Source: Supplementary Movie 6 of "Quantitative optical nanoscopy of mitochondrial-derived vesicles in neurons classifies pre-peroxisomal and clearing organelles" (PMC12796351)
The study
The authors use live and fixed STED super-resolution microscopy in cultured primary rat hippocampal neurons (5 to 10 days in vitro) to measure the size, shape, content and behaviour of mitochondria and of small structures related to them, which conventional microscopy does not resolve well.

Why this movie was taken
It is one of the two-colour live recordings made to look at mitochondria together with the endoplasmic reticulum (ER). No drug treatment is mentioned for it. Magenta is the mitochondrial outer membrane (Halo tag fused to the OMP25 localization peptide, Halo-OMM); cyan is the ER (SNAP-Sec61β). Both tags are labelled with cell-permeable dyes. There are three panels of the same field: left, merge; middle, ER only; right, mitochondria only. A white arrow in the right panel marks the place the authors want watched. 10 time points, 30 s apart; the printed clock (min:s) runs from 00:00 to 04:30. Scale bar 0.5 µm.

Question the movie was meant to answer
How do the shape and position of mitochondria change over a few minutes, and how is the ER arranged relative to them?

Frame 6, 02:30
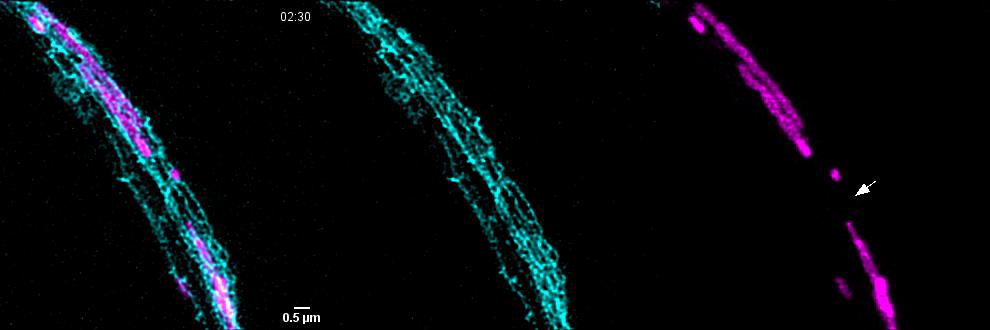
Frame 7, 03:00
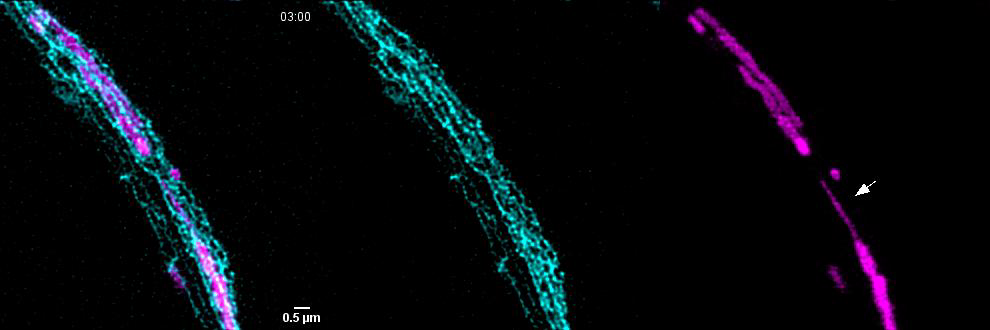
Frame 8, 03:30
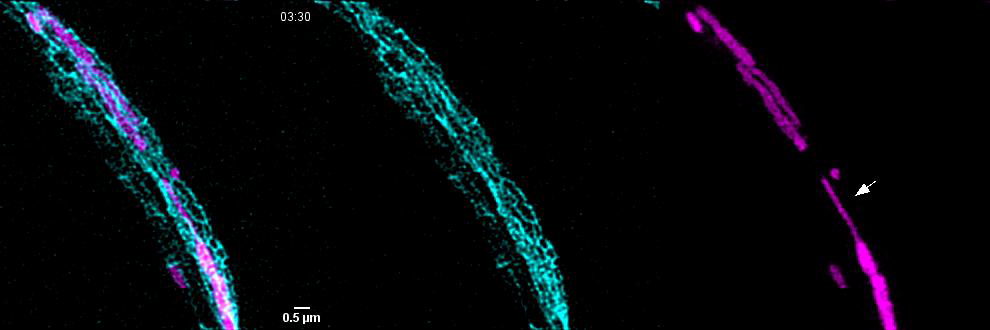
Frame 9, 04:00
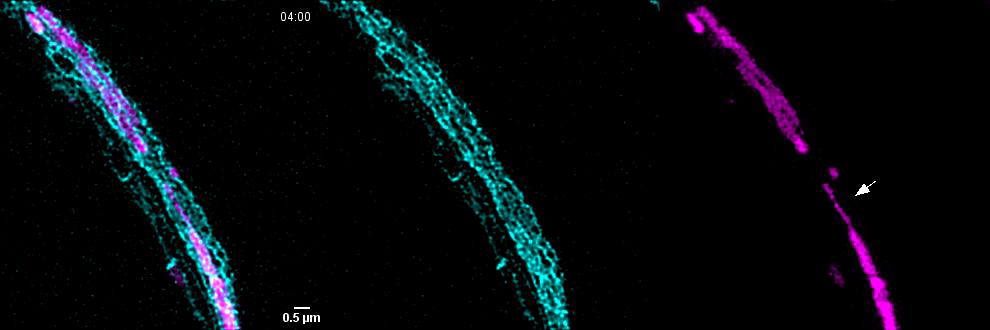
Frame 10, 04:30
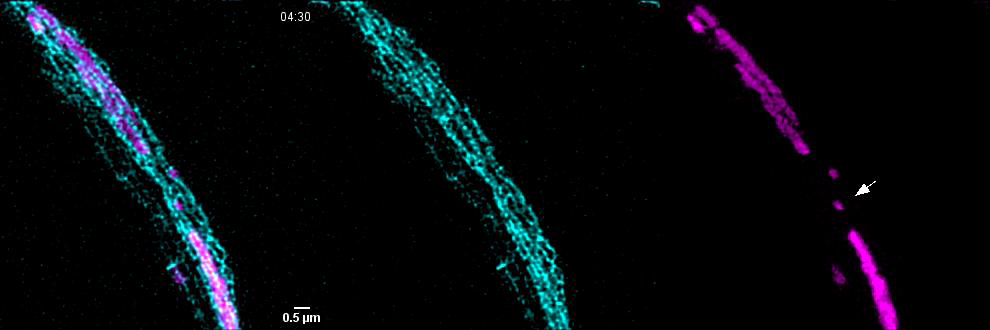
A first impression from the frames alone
The thick body advances into a tubule whose tip is nearly held, and a thin spot next to a bead marks where the remnant later sits. In the frames, between 03:30 and 04:00 the thick part moves about 0.3 µm forward while the tip slips back about 0.2 µm. One spot about 0.6 µm behind the tip falls below half the flanking label, with the brightest bead on its parent side. At 04:30 the body is within about 0.1 µm of that bead. Inference: an anchored tip could build tension, and beading (a pearling-like instability) could select what becomes the remnant before any division machinery acts. Because the surviving body is at the bead and not at the tip, the distal segment must have collapsed onto it, detached or faded.

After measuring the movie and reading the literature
Mitochondrial tubule leaves its fragment mid-length, not tip
In one event, a thin mitochondrial tubule shortened from both ends, had a thin spot in one frame, and 30 seconds later a small piece lay about 0.8 µm behind where its tip had been; nothing in the movie shows that tension or beading chose that place.

This is one tubule and one event, and the break falls between two frames 30 s apart. Tension, microtubules, DRP1 and the inner membrane were not recorded, so no cause can be tested.

A mitochondrion in a neuronal process has a thin tubule out by 03:00; at 04:30 a small isolated piece of outer membrane lies in the gap. The first reader noted a thin spot at 04:00 beside a bead where the piece later sits, and proposed that a held tip builds tension and beading selects the fragment.

The measurements mostly hold. Between 03:30 and 04:00 the front of the thick part advances 0.31 µm and the tip goes back 0.19 µm. The thin spot is 0.62 µm behind the tip; the next bead is at 0.91 µm and the remnant's centre at 0.94 µm. The spot has 0.41 of its neighbours' label, against 0.74 for the lowest place scanned in the two earlier frames, and simulated noise rarely gives such a dip. But it appears in one of three tubule frames, so a brief focus change is possible, and the 03:00 tubule is also dim near its tip.

Two features were missed. A second low at the base is present in all three frames. And the thick part does not travel: its rear is still, while its front narrows and stretches forward.

The tubule thus shortened from 2.31 to 1.81 µm with its tip slipping, which is expected to relax a pulled tube. The bead is brightest only by peak pixel, and a random spot lies within 0.13 µm of a bead about 80% of the time. Tension and bead selection are not supported. That the distal part collapsed, detached or faded is sound but unresolved; the label leans to collapse without deciding.

None of the five other movies repeats the sequence. In Movie 1 one neck parts while another similarly thin neck persists, so thinness alone does not fix the break site. The rest were judged by eye.

Fig. 9b shows this event without the 210 and 240 s frames. The movie description says tip release, the caption lateral protrusion. The pixels show the piece 0.8 µm behind the last visible tip. ER is low at the thin spot and high at the base low, in a single frame.

The nearest paper opened, PMC10998583, describes tubule pull-out followed by breakage at the base or within the tubule. What is left is one neuronal example and a possible correction to where the fragment forms.

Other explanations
1. Held tip raises tension and beading picks the remnant (first reader): about 7%. For: thin spot, bead and remnant coincide (1 of 1). Against: the tip slipped back and end-to-end length fell, which is expected to relax a pulled tube; rear body static; variation at 03:30 only 9%, so no stable beading; bead match likely by chance. Tension is not measured.

2. Fate of the distal part, sub-cases of the best explanation: (a) it collapsed parent-ward into the remnant; (b) it was lost and the middle segment rounded up. Remnant corrected for fading (about 13.5k) equals the distal segment (13.9k) and is 75% of the middle (18.0k), which leans to (a), but saturation, deconvolution, bleach correction and compression make this indecisive. Cannot tell.

3. Thin spot is a momentary focus or motion gap: about 15%, for the spot only; it can coexist with the best explanation. For: one frame, slow line scan. Against: segments in line within about 1 px, ER rows normal.

4. Unrelated punctum entering the gap: about 5%.

5. Light damage: not excluded here. The paper's TMRE control shows little STED effect.

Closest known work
PMC10998583 (opened), the nearest: a thin tubule pulled from a body disconnects at the junction (52.2%) or within the tubule (48.8%), otherwise retracts; tensile force, DRP1/MFF and ER crossing shown. Same: sequence, Omp25 label, break within the tubule possible, small product. Differs: COS-7 and other lines rather than neurons; no prediction from a prior thin spot in the passages read. Left as new: one neuronal example with the piece mid-way along the former tubule.

PMC7478960 (opened): KIF5B-driven thin tubules extend and retract, often at ER contacts; no fragment release in the passages read.

PMC13627768 (opened): pearling review; a single frame is insufficient and a pearling-to-vesicle route would need direct demonstration.

PMC11617631 (abstract only): fission of double-membrane tubes under tension.

PMC5576516, PMC12778047 (abstracts only): friction-driven scission of elongating or tensed scaffolded tubes; here the tube was shortening.

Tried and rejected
Field drift (too small). Shot noise plus deconvolution as source of the thin spot. Dropped scan line. Whole-body translation (rear static). Bead position as a predictor (chance match high). Label budget (indecisive). ER marking the thin spot (low there; OMM-ER correlation along the tubule -0.32, -0.37 and 0.15 in frames 7-9). Thinness as a sufficient predictor of the break (Movie 1: one of two necks breaks). Searches for tension or pearling acting before scission in neuronal tubules returned no such report.

